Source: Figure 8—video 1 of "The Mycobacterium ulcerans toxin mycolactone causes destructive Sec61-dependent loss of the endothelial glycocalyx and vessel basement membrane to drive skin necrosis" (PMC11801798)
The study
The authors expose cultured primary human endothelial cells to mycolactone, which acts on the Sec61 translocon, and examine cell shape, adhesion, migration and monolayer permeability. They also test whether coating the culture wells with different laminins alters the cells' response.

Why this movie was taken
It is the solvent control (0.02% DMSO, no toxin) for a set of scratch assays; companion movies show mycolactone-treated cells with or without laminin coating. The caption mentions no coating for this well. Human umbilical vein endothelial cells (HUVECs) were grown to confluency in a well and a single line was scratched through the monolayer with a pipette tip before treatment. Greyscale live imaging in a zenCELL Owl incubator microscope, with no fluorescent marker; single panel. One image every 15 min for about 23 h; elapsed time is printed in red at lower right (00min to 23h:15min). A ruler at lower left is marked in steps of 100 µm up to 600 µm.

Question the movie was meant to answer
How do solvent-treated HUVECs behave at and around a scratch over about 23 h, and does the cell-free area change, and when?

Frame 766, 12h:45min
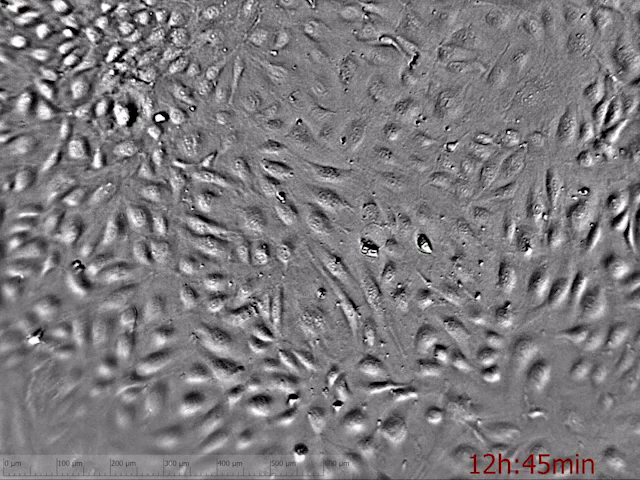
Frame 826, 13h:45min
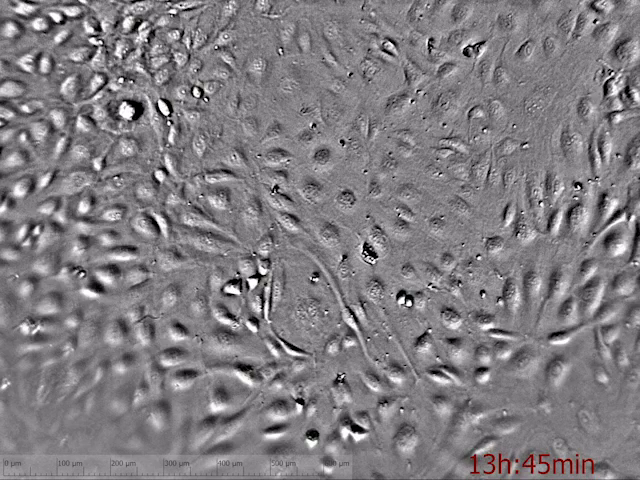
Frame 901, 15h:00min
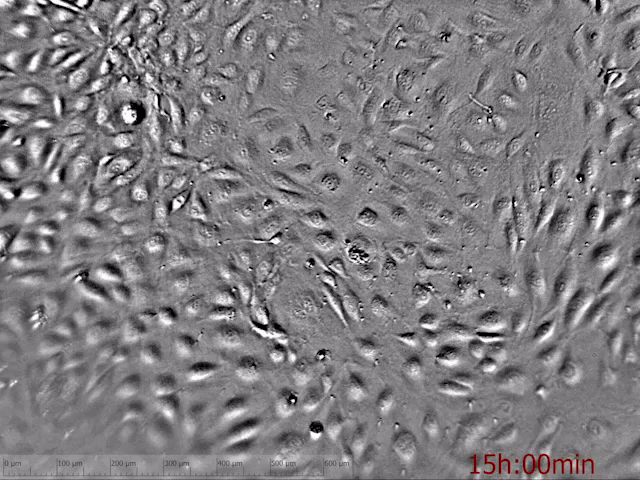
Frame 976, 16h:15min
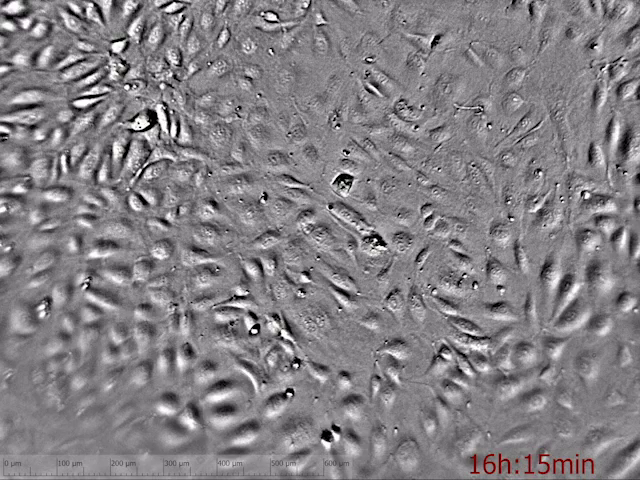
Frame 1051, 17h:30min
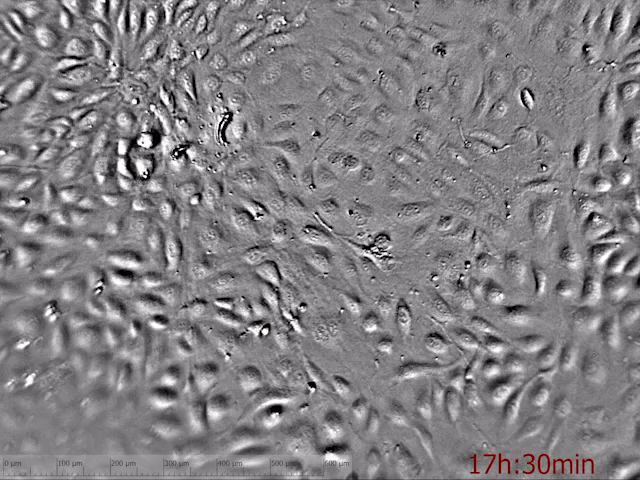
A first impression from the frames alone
Apparent cell deaths cluster in one sheet and mostly arrive one after another next to earlier ones. Seen: a long-rounded cell blebs and collapses at 18h15-18h30. An adjacent cell turns to beads at 16h30, a second refractile rod appears nearby by about 17h, and a new blebbed mass forms beside the old clump at 22h30. Further dark or beaded masses appear at 21h45 and 22h45 deeper in the same sheet. No comparable run is seen in the other sheet. Inference: crowding, a delayed effect of damage at scratching, or spread of stress from dying neighbours could produce clustering in a toxin-free well. This matters because the control death rate and pattern is the baseline for mycolactone.

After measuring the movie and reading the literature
Four of seven deaths in one patch
In an untreated scratch-wound culture of human vessel-lining cells, seven cells broke up after the gap closed and four of them died close together, but the time order gives no good evidence that one death triggered the next, and the cause is untested.

First, what is missing. The null limited to the rectangle around the deaths, which removed apparent clustering in the comparator, was not run on this movie; there is no second solvent-control scratch film; and nothing here tests cause. No calls remained to add a test.

The wound closes at about 10 h, and afterwards 7 cells of about 470-500 clearly die. Four of the 7 lie in one patch of the left sheet. In successive 15-min images each changes abruptly from intact to granular or beaded: an elongated cell at 16.50 h, a flat cell that granulates at 16.75 h and is a refractile rod at 17.00 h, the large round cell at 18.25 h, and a flat nucleated cell at 22.50 h beside the clump left by the first. Two more die deeper in that sheet at about 21.75 and 22.75 h. The first reader missed the seventh, in the healed gap at 10.75 h. One right-sheet event is ambiguous. Divisions were detected in both sheets, so the detector was not blind on the right.

Are they clustered? Six pairs lie within 130 um, five of them in the patch, against 0.95 expected on random detected cells (P=0.001), 1.57 with left cells only (P=0.009), and P=0.0015-0.0065 with density weighting. The patch was noticed before it was tested, and there is one field.

Does one death lead to the next? Six permutations of death times over fixed positions give P=0.115-0.28. This does not support spread and, with seven events, cannot exclude it. Crowding is not supported: local counts span percentiles 4 to 90, though measured at one time point. Scratch damage is not excluded: two of four patch cells backtrack to behind a second damaged clump at the margin and two leave the field, using flow checked on one cell back to 9 h.

The only other toxin-free movie, unscratched HDMECs, shows 17 similar deaths read by eye. They look clustered on a whole-field null (14 pairs against 6.1, P=0.009) but not within their own rectangle (14 against 14.0). The mycolactone movies are not toxin-free controls.

The source paper's scratch plots stop at 16 h, and the passages read do not mention these deaths. It plots mean control survival of about 87-92% in HDMECs, so some control death is expected. It is the only paper I opened.

Verdict: a real, small patch, 4 of 7 deaths in one field, most simply spontaneous death with chance or a local predisposition. Spread, crowding and scratch damage are not demonstrated.

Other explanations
1. Contagion from dying neighbours (about 12%). For: 3 deaths within 1.75 h and about 160 um, and the 22.50 h death beside earlier debris. Against: all six main-movie Knox tests non-significant (P=0.115-0.28) and six HDMEC Knox tests (P=0.27-0.85). Low power; no block of signalling or debris removal was possible. Other cells next to the debris still look intact in the strips, but they were not counted.
2. Crowding (about 8%). For: the sheet looks more packed. Against: local cell counts around the 7 deaths sit at percentiles 4, 29, 69, 69, 69, 82 and 90. Density was measured at one time, 16.5 h, with a crude detector, so it is mis-timed for the 10.75 h and 21.75-22.75 h deaths.
3. Delayed scratch damage (about 12%). For: damaged clumps line the margin at 0-2.5 h, one at upper left and a second near x60-105 y145; two of the four patch cells backtrack to about x27-30 y137 at 0.5 h, which is behind that second clump. Against: neither lands on a clump, and the other two trace outside the field. Not excluded: the flow was checked on one cell only, by eye, back to 9 h.
4. Shared lineage or a pre-damaged clone (about 10%). The 17.00 h and 22.50 h cells backtrack to nearly the same point, but flow cannot separate neighbours and the second start point was approximate. Untestable here.
5. Artefact, or division mistaken for death (about 3%). Divisions appear as smooth bright bodies that re-flatten and were excluded by eye.

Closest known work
Nearest paper opened: the source itself, PMC11801798. Same: control endothelial cells die at a low rate (Fig 8 supplement 3). Different: HDMECs, an endpoint fraction, no positions or times. What is left as new is only the position and timing of 7 deaths, 4 of them in one patch, in one HUVEC field.
No other paper was opened; these were read as search abstracts only:
- PMC11308913 (not opened): apoptosis-induced ERK waves in MCF10A; a dying cell acts on neighbours, but in epithelium with signalling measured.
- PMC8590049 (not opened): apoptotic stress releases FGF2 that protects neighbours; predicts the opposite of contagion.
- PMC11639682 (not opened): ferroptosis spreads over at least 5 mm at about 5.5 um/min; here a few cells die over 6 h.
- PMC6299096 (not opened): sister cells share fate under cisplatin, not from proximity; supports kinship as a rival.
- PMC12528690 (not opened): apoptotic retraction leaves substrate-bound footprints; about debris, not clustering.
No paper on spontaneous death patches in HUVEC monolayers appeared in the searches; the searches were few and keyword-based.

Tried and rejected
- Unfiltered texture detection gave 1,994 tracks, unusable; replaced by an onset detector with review by eye.
- HDMEC DMSO first gave 0 events because of low contrast; after contrast matching it shows many, so the zero was not used.
- HDMEC clustering on a whole-field null (14 pairs within 130 um against 6.1, P=0.009) vanished in the rectangle spanned by the deaths (14 against 14.0, P=0.51; 19 against 20.5 at 160 um; 28 against 30.5 at 200 um). This null is conservative because the deaths define the box; it was not run on the main movie.
- Scratch damage: an earlier wording of mine overlooked the second damaged clump near x60-105 y145; the case against this rival is weaker than first stated.
- Death in mitosis for the large round cell: large and round for over 6 h, but no chromosome marker.
- Call limit reached: one search and two paper readings refused, and no missing test could be added at review.

